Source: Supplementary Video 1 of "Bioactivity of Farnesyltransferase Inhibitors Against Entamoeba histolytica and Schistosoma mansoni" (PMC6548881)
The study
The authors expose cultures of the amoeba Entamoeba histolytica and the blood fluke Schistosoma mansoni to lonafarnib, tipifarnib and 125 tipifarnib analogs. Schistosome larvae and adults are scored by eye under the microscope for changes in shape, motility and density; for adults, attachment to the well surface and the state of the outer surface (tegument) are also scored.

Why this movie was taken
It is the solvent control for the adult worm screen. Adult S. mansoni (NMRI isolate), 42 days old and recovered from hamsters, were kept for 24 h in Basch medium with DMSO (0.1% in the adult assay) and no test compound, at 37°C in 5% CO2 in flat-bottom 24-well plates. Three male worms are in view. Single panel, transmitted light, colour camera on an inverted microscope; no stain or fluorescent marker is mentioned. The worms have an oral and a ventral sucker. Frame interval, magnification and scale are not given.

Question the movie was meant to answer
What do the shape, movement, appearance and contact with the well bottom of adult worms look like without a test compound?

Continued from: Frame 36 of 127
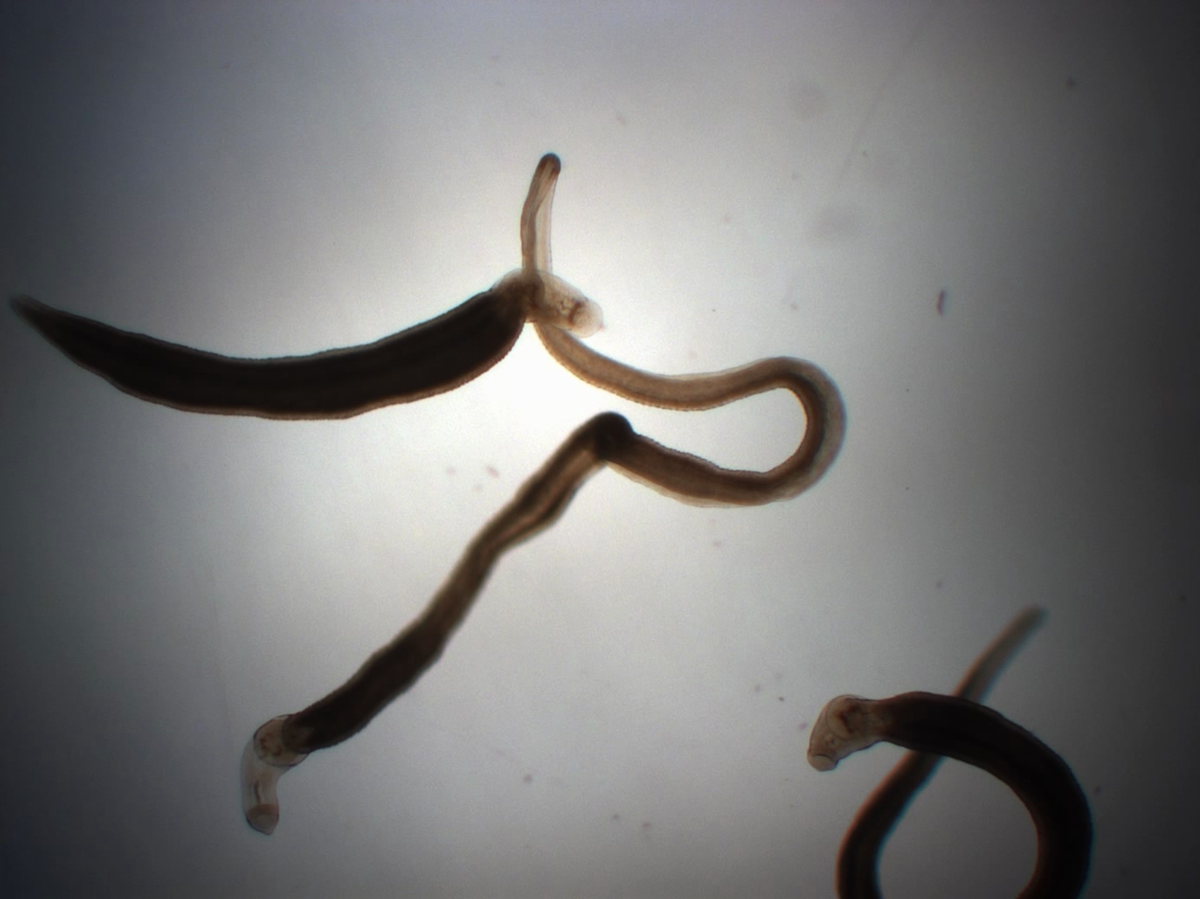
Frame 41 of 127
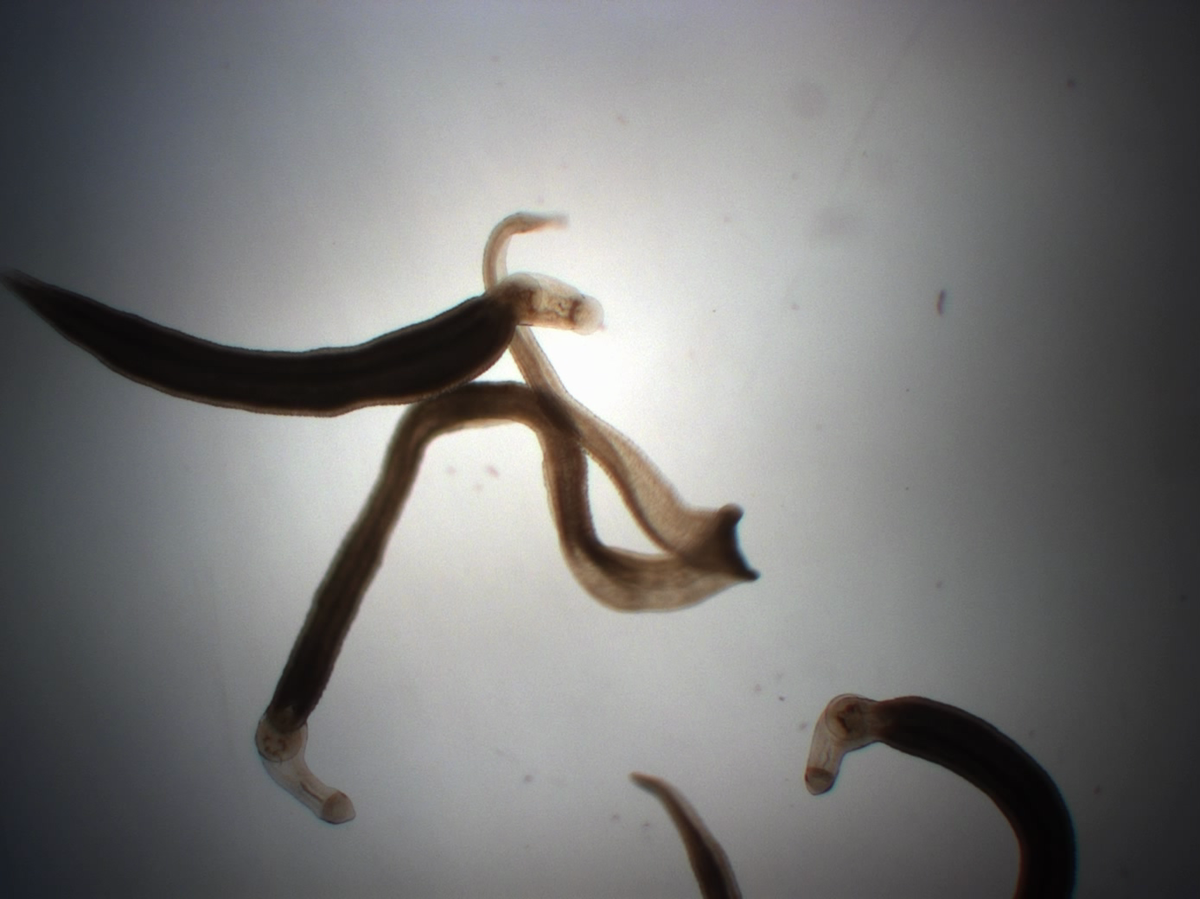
The middle worm undoes its kink and folds again farther back, so the dense knot was a reversible posture rather than damage. The knot softens first and vanishes as the front trunk straightens and lengthens by about a fifth, probably through circular squeezing and release of the local twist.

The smooth hind bend then tightens progressively into a notch with two dark points joined by a dark crescent, while the trunk on both sides becomes broad and pale. This third appearance, on a stretch that was smooth moments before, strengthens the idea that tight bending spreads and buckles the canal flanks. Late in the interval the front trunk bows toward the upper worm and reaches its flank. The ventral sucker region stays nearly fixed while the forebody swings across it and the tail curls, then reopens.

The lower worm's tail sweeps rapidly past its own head, opening the loop, as its forebody slims. The upper worm holds its trunk almost still, extending its forebody slightly.

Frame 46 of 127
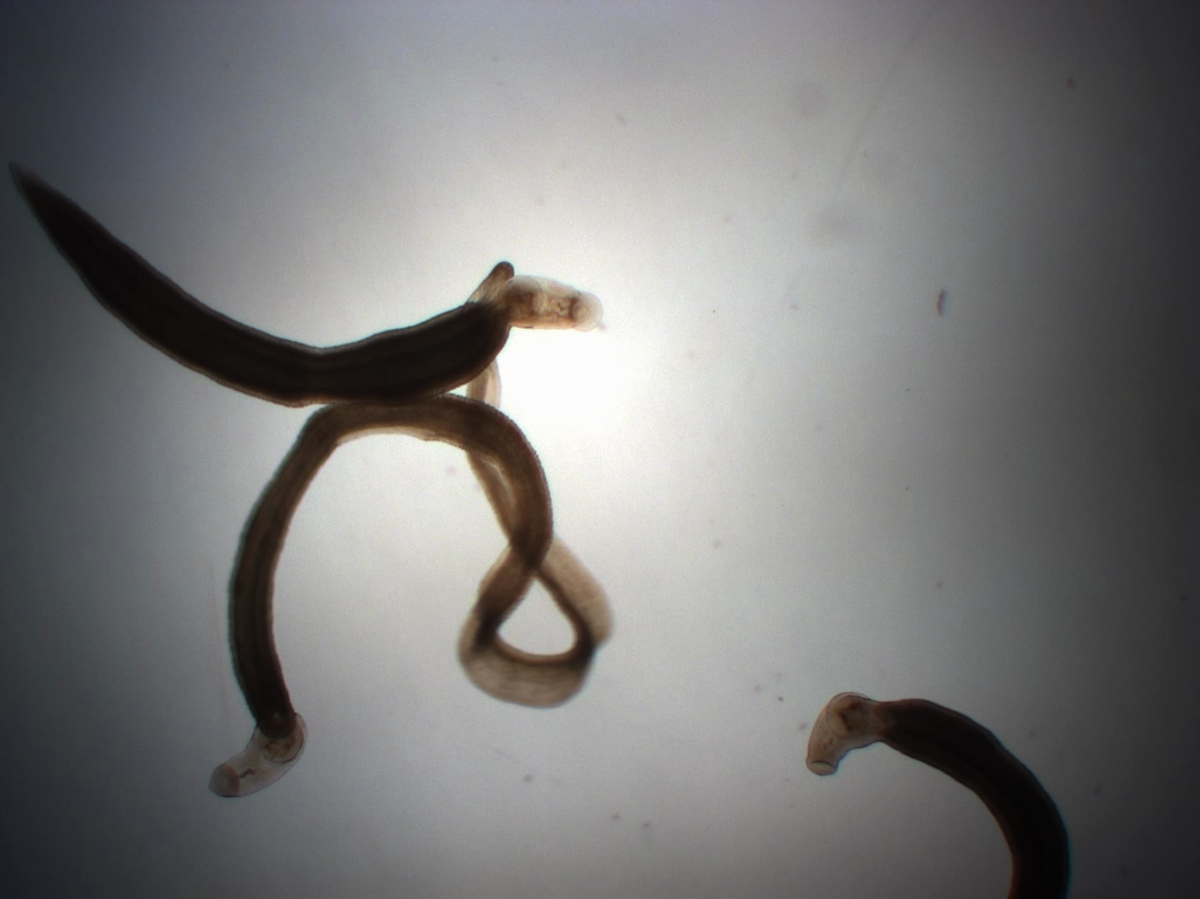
The middle worm turns its single sharp fold into a double-cornered loop, so it can bend neighbouring stretches of trunk independently. While the notched fold persists, a second fold tightens just headward into a dense knot; both corners then round out and the trunk crosses itself. Between them the body is broad and pale, switching abruptly from the narrow, dark trunk ahead. This fits flanks opening flat, or the body turning over, at the corner. The two dark points fade again as the fold opens, further supporting reversible canal buckling.

Its tail reverses its hook, sweeps across the upper worm's forebody, then doubles back beside that worm's neck. The forebody swings early around the still nearly fixed ventral sucker region, while the front trunk bows.

The upper worm progressively swings its hind half away, its head barely moving. It bends where the neighbour's arch meets it, so muscle or pushing could be responsible. The lower worm withdraws its tail from view and slightly shortens its forebody.

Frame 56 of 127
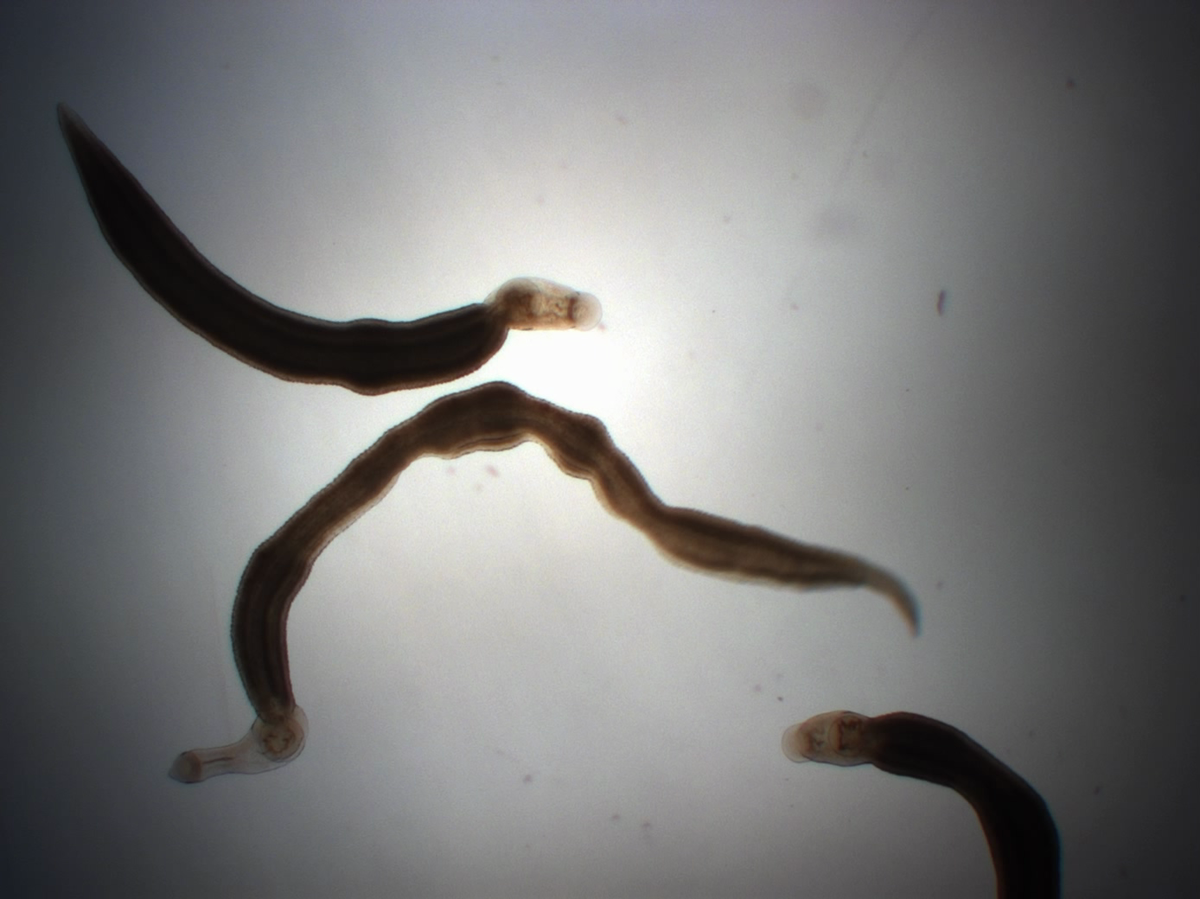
The middle worm unwinds its double-cornered loop and throws its hind body into a long reach, showing that even this tight folding is reversible. It first tucks the loop toward its own front trunk, stretching the tail into a pale, thin strap that stays beside the upper worm's neck. The loop swings back out, then just past mid-interval the tail comes free and whips outward. The tail was probably snagged or pinned there, though muscle could have held it.

Once free, the hind body is briefly short, dark and knobbly, with several constrictions, then lengthens. Longitudinal shortening with uneven circular squeezing fits this; the broad, pale flanks probably fold inward too. The ventral sucker region stays nearly fixed as the forebody thrusts out a slender neck.

The upper worm keeps swinging its hind half away early on, fastest while its neighbour's arch still touches it, and does not spring back once the arch withdraws. It dips slightly, moves farther away when the arch returns, then holds that bow to the end. Pushing may therefore have helped place it, but its own muscle probably maintains the posture. Its mid-trunk bulge persists without contact, so is probably muscular. The lower worm straightens its forebody.

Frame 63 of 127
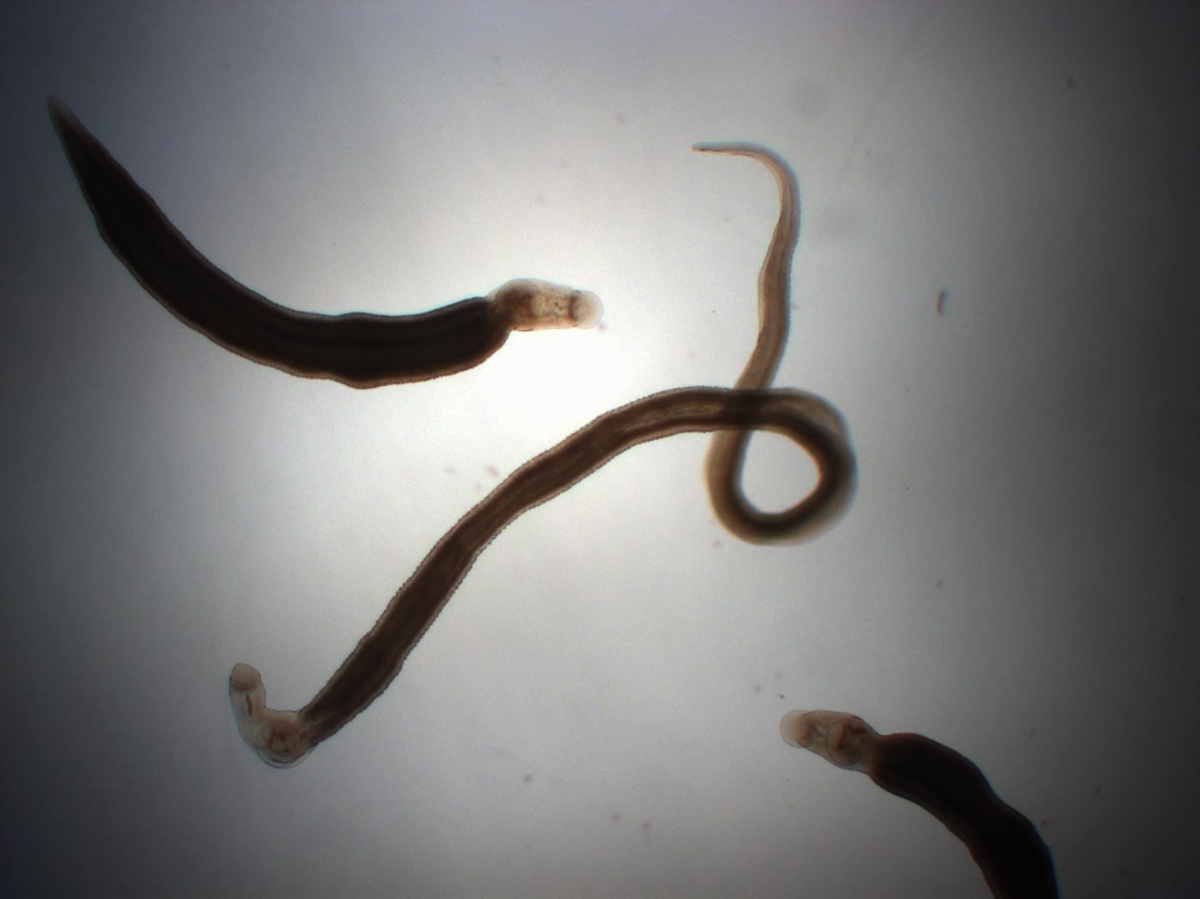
The middle worm stretches its whole body by roughly 30%, then throws its hind half into an open loop. The trunk's bulges and constrictions smooth away progressively as it narrows, as expected when circular fibres tighten along much of the body. The hind body first swings steadily with a hooked tail. It then twists or pinches abruptly just behind a pale, spread flank, and from that region the loop closes rapidly. This sequence suggests torsion, perhaps from diagonal fibres, helped turn a bend into a coil. The loop then widens as the tail draws out thin.

No neighbour touches this worm, so its own muscles can produce such bends. The loop's inner side is dark and its outer side pale, but no paired dark points appear, consistent with canal flanks buckling mainly in tighter folds.

The ventral sucker region barely moves while the forebody swings and shortens. The untouched upper worm holds its bow almost unchanged and only smooths its bulge slightly, so it is maintaining a posture rather than recoiling from an earlier push. The lower worm's trunk slowly straightens behind a nearly still head.

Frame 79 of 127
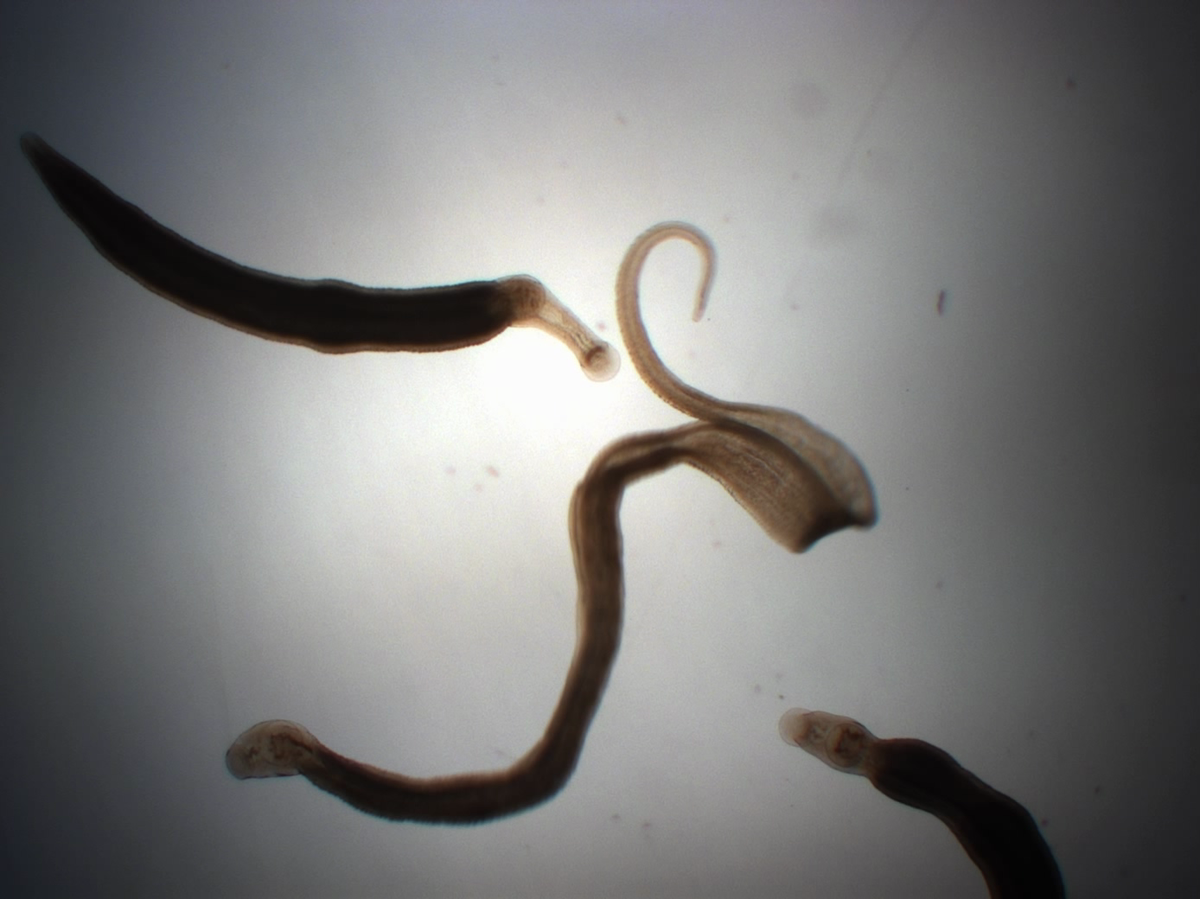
The middle worm tightens its open loop into a flat hairpin, giving the clearest support yet that tight bending spreads and buckles the canal flanks. The trunk beside the bend broadens and pales as the loop narrows; a dark notch forms, then two dark points joined by a crescent appear once the two sides close together. Longitudinal muscle on the inner side probably drives the closure, while the lengthwise-lined, fan-like tissue fits opened flanks.

Ahead of the loop, a pale, twisted-looking stretch appears early on and fades again while staying about the same distance behind the ventral sucker, so it is a passing local twist or squeeze rather than a travelling wave. The front trunk then bows abruptly around a nearly fixed ventral sucker region, and the forebody swings, then shortens. The tail doubles back, touches the upper worm's oral sucker, swings away and uncurls.

The upper worm slowly straightens its trunk, then late thrusts out a slender, turned forebody while its ventral sucker region stays put. This follows the contact, but could be spontaneous probing. The lower worm barely moves, so activity differs widely among controls.

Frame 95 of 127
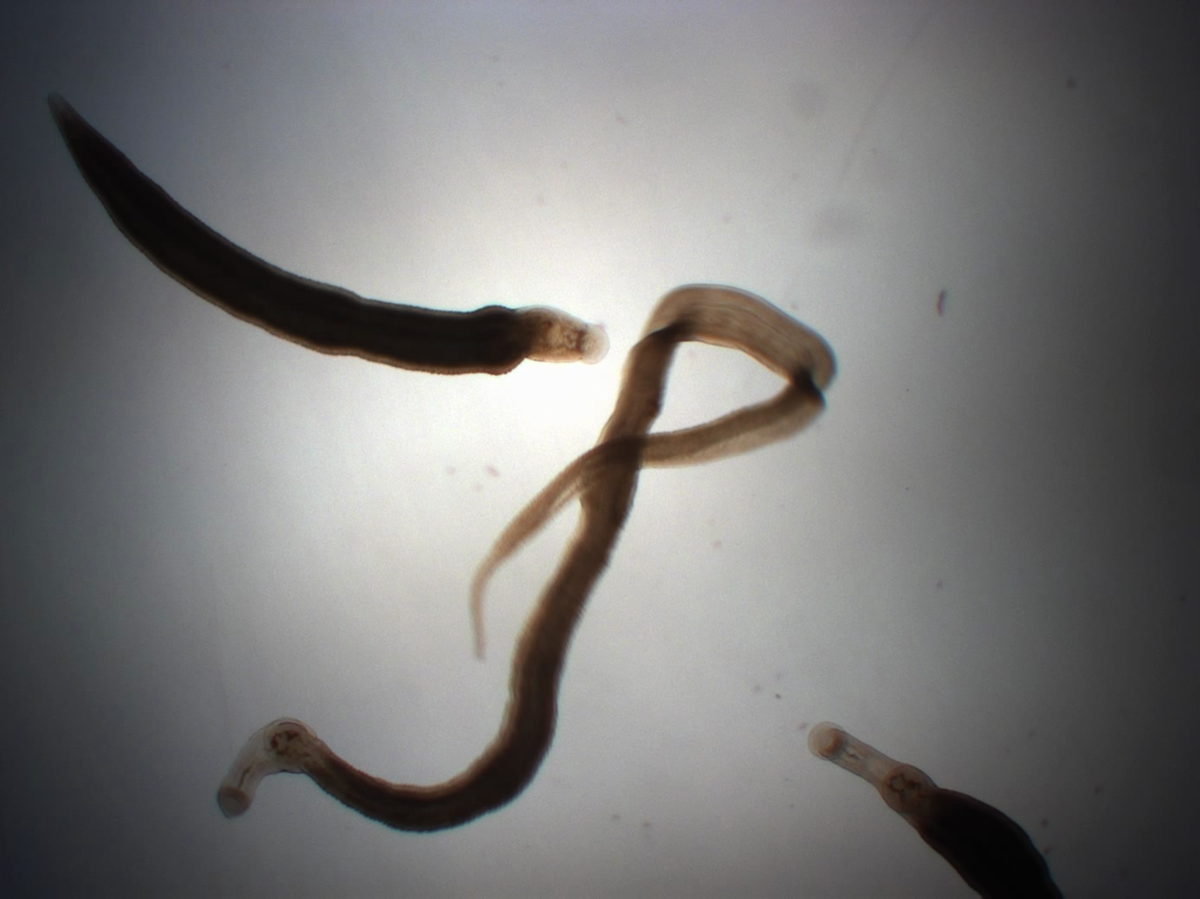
The two quieter worms now shift their suckers in turn, like leech-style crawling, which is known in flukes [PMC4571110]. The upper worm holds its extended oral end nearly in place early on while its ventral sucker region and trunk are drawn up to it; its tail tip follows by about one body width, so the whole worm steps forward rather than merely retracting its forebody. The neighbour's tail brushes its head during this step, but a later crossing triggers no new probing.

The lower worm steps backward twice. Each time its ventral sucker region slides back while the oral sucker stays still, stretching the forebody, and then the oral sucker slips back by a smaller distance while the ventral sucker stays still. This alternation strongly suggests that the two suckers grip and release in turn.

The middle worm completes another cycle of folding, reaching and refolding, pivoting on a ventral sucker region that stays almost fixed while its trunk swings widely. The hairpin persists at first, behind a pinched or twisted waist and a dark swelling, then opens quickly, probably through circular squeezing. The body next arches and closes rapidly into a loop, its tail crossing its own trunk. Two corners flank a broad, pale stretch, and dark points return at the tighter one, as expected for spread, buckled canal flanks. The forebody lengthens and sweeps around the sucker.

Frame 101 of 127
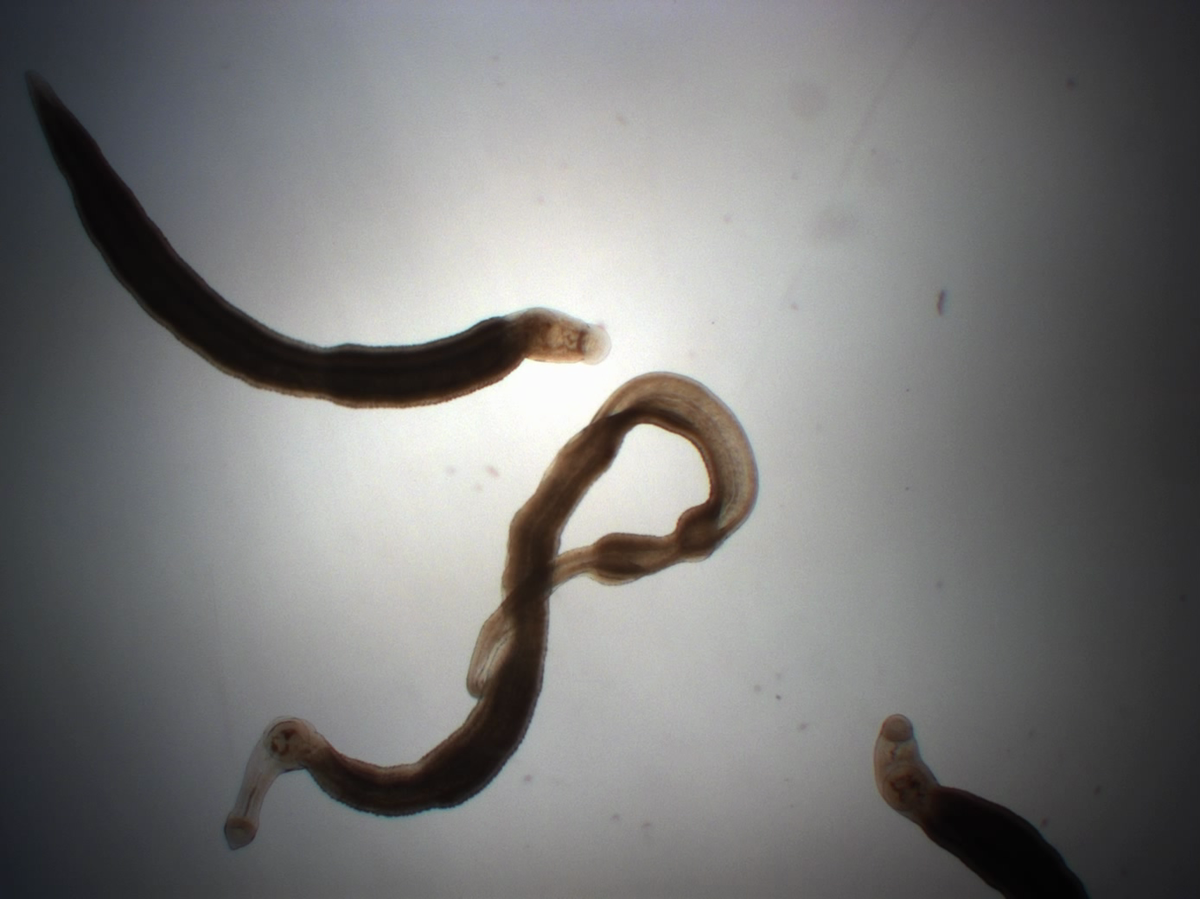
The middle worm turns its sharp corner into a smooth arc, then forms constrictions along its hind body. The two corners draw closer at first and the dark points persist, but the tighter corner then opens abruptly and the points vanish, again consistent with reversible canal buckling. A dark knot forms near the crossing as the corner opens, and a second joins it nearer the arc, with waists between and a thin, pale strap behind. The first knot keeps nearly the same place along the body while the loop shifts around it, so these look like standing contractions; circular squeezing could bunch tissue between the waists, though twisted flanks could also look knotted. The tail swings outward, curls its tip, then sweeps back and doubles over. Its ventral sucker region still hardly moves.

The lower worm now keeps its ventral sucker region still while its oral end abruptly lets go, shortens and turns. This is the oral half of another alternation, as expected if the suckers grip in turn. The upper worm lengthens by roughly 15% and gradually bows its trunk around a fixed head without contact, so its own muscle can produce this bend.

